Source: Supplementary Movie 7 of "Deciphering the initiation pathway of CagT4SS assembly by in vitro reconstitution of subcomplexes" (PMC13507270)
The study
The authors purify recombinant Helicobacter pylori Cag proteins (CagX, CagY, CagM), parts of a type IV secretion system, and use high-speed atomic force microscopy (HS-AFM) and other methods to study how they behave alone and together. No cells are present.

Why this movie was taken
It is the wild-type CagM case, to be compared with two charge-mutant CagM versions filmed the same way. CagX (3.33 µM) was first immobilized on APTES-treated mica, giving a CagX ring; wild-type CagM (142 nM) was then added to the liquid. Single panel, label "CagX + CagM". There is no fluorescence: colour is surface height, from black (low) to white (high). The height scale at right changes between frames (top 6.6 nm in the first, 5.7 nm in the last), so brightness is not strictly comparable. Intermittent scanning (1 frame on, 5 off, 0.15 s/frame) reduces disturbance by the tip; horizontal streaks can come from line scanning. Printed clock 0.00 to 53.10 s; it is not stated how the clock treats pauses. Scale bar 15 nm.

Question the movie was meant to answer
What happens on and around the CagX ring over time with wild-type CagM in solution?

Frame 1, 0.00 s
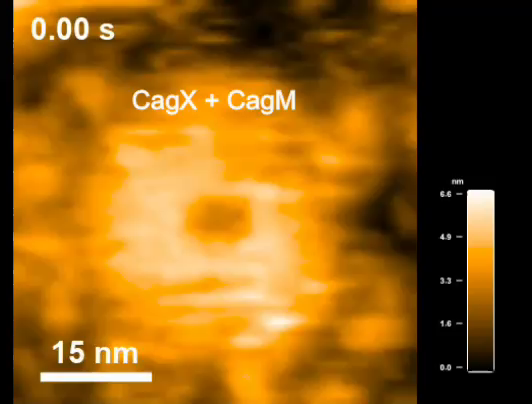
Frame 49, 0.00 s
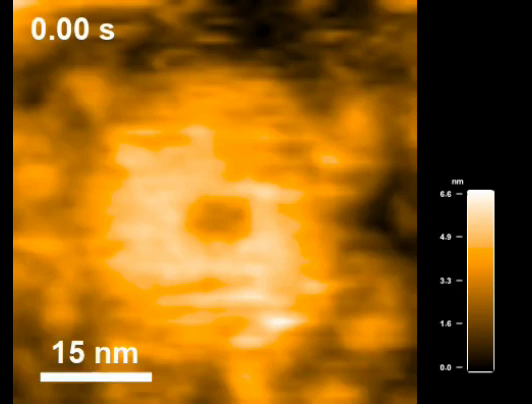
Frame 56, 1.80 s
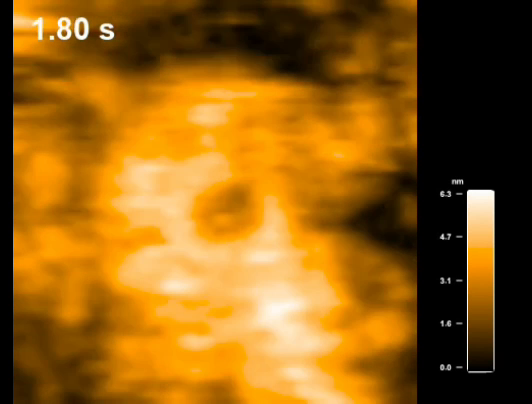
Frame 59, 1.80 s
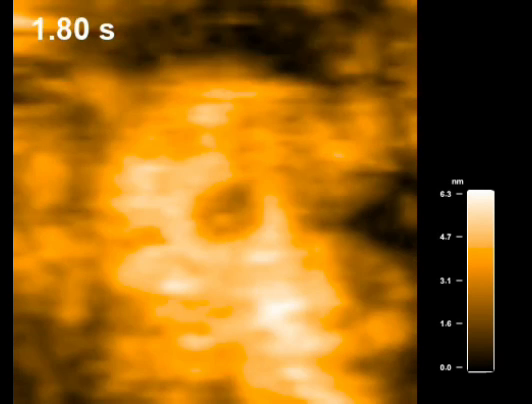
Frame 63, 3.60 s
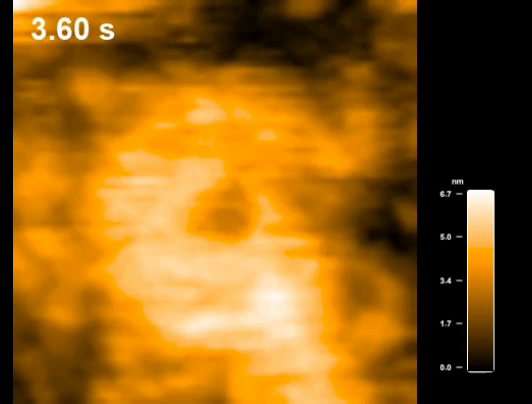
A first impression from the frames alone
One ring-relative hotspot recurs throughout: initial streaky spots, displaced lump, cluster tip and bridge foot nearly coincide. The notes treat these as separate events. By eye, the high spot at 0.00 s, the peaks at 1.80 and 4.50 s, the lump at 18.90-20.70 s, the cluster's tip lump at 30.60-36.00 and 45.00-46.80 s, and the foot of the bridge at 48.60 and 53.10 s all lie in nearly the same direction from the cavity, roughly 15-17 nm out (seen, approximate). Protein leaves and returns to this spot between those times. Inference: it may be a preferred CagM docking site set by the CagX ring or by a retained CagM seed, so the exchange would not be random around the ring. Mobile CagX, or a sticky patch of APTES-mica beneath the spot, could give the same result.

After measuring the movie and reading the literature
High spot beside the gap never empties
On one protein ring filmed for 53 seconds, the rim beside an opening stayed thick in all 60 scans while the layers around it changed, but it was the highest point in only about a quarter of them, and the film cannot show that it is a special docking site.

The first reader proposed that protein leaves and returns to one position on the rim of a CagX ring. I converted colour to height in all 60 unique scans and followed the cavity. Everything below concerns one ring.

There is a real thick place. At 13-18 nm, mean height is greatest at 60 degrees clockwise from image right, 0.90 nm above each scan's median. But it is the highest rim point in only 15-17 of 60 scans, and in 6 of 13 scans taken from the claimed times. A second position near 18 degrees wins almost as often. A search for local lumps finds one at the spot in 57 scans, yet 53-55 scans show a weaker one at three other angles.

"Leaves and returns" fails. The spot falls below 3.8 nm in 0 of 60 scans, while the open gap beside it reads 2.3-2.4 nm. Roughly 1-1.5 nm comes and goes on a layer that stays.

The neighbour is what empties and fills. Before 12.6 s the thick layer starts near 50 degrees and runs clockwise. Then the gap fills, thins at 18.9-23.4 s and refills, while the far part of the first layer sinks. The spot belongs to both patches, and the angular profiles of the two halves are nearly unrelated (r = 0.07).

Whether 60 degrees is favoured beyond such overlap is unsettled. With two epochs rotated at random, p is 0.03 for mean height and 0.21-0.38 for occupancy at 13-18 nm, and 0.10 and 0.45 in the paper's 10-20 nm band. With three epochs at the outer rim, p falls to 0.001-0.003 for mean height. Nearer the centre there is no effect. An excess only at the outer rim, next to a surface stub, also suits support from outside the ring. Supplementary Fig. 25a shows another ring whose brightest side adjoins an outside lump. Ring-versus-surface tests disagreed.

Of three other rings measured, two have a lasting favoured side, one of them with a mutant that makes no outer ring. Lasting asymmetry is therefore not specific to wild-type CagM.

The paper already reports CagM exchange, moving open ends and 2.7-fold preference for binding beside an occupied sector. What remains new is modest: one sector stayed covered while its neighbours changed. A lasting seed is possible but untested: that needs many rings, CagM washout and identified CagM. The main figure of this movie, 3f, could not be viewed.

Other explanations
1. Support by the surface or a neighbouring lump (about 28%). For: a surface stub at 82 deg, 23 nm out, averages 4.1 nm beside the spot; the excess exists only in bands reaching the outer rim; Supplementary Fig. 25a shows another CagM-CagX ring whose brightest side, also in the temporal mean, adjoins an outside lump. Against: no direct test.

2. Preferred docking site or retained CagM seed fixed to the ring (about 12%). For: outer-rim mean tests; the gap filled beside an occupied sector; after 12.6 s spot and gap heights rise and fall together (r = 0.51, versus 0.31 at 320 deg and -0.27 at 130 deg), although adjacent sectors would correlate anyway. Against: never empties; 6 of 13 claimed scans; two favoured positions.

3. Fixed spokes of the sevenfold complex. The two positions (about 60 and 18 deg) are about 43 deg apart, near the 51 deg spacing of the lobes in Supplementary Fig. 27. This could explain why peaks sit at two places, not why this pair is favoured. One spacing only; not tested, and not exclusive of the others.

4. Tip or display artefact (about 10%). Scale changes were corrected; the lump is compact over many scans, unlike horizontal streaks. Tip effects can still change which lump looks highest.

Ring versus mica is undecided: relative motion was only 1.0 nm (y) and 0.6 nm (x) s.d.. Spot scatter in y is 1.22 nm (ring frame) against 1.61 (mica), favouring the ring, and in x 1.09 against 0.91, favouring the mica. Independent tracking followed neither (r = 0.19 and 0.12), though it placed a surface blob correctly (r = 0.90).

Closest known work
PMC13507270 (source, opened) is nearest: CagM exchanges, open ends move, and binding is 2.7-fold likelier beside an occupied sector. Left as new: on one ring, one sector stays covered throughout while patches on either side exchange. It pools sectors and does not test for a favoured position in the passages read.
PMC7545167 (opened in passages): HS-AFM of septins, where existing filaments template new ones. Same idea of retained protein guiding addition; different protein and geometry.
PMC7511236 (opened in passages): cryo-EM core complex with two CagM copies per unit; static.
PMC11024343 (opened in passages): periplasmic ring stays structured without CagT or CagM; no dynamics.
PMC5684232 (abstract only): HS-AFM of proteasome ring disassembly; different system.
A search for repeated binding at one ring site found no match.

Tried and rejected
- My first draft said about fourteen late scans peaked at 15-22 deg and ten at 56-64 deg; recounting a check gives twelve and eight.
- Short-block rotation nulls (0.9-18 s, p <= 0.001) rejected: long-lived layers make neighbouring scans dependent.
- Local-maximum count (57 of 60) rejected as distinctive: other angles reach 53-55.
- Ring-versus-mica tests inconclusive. The y slope of 1.23 on ring motion is biased, because the search window moved with the ring and both variables share tracking error.
- Mutant movies: the Movie 9 preference at 345 deg lies near the fast-scan axis and may be streaking; Movie 8 cavity track s.d. was 4.5 and 3.2 nm.
- Movie 10 (CagX-only ring disrupted or ended within seconds) and Movie 5 (small, crowded rings) not measured.

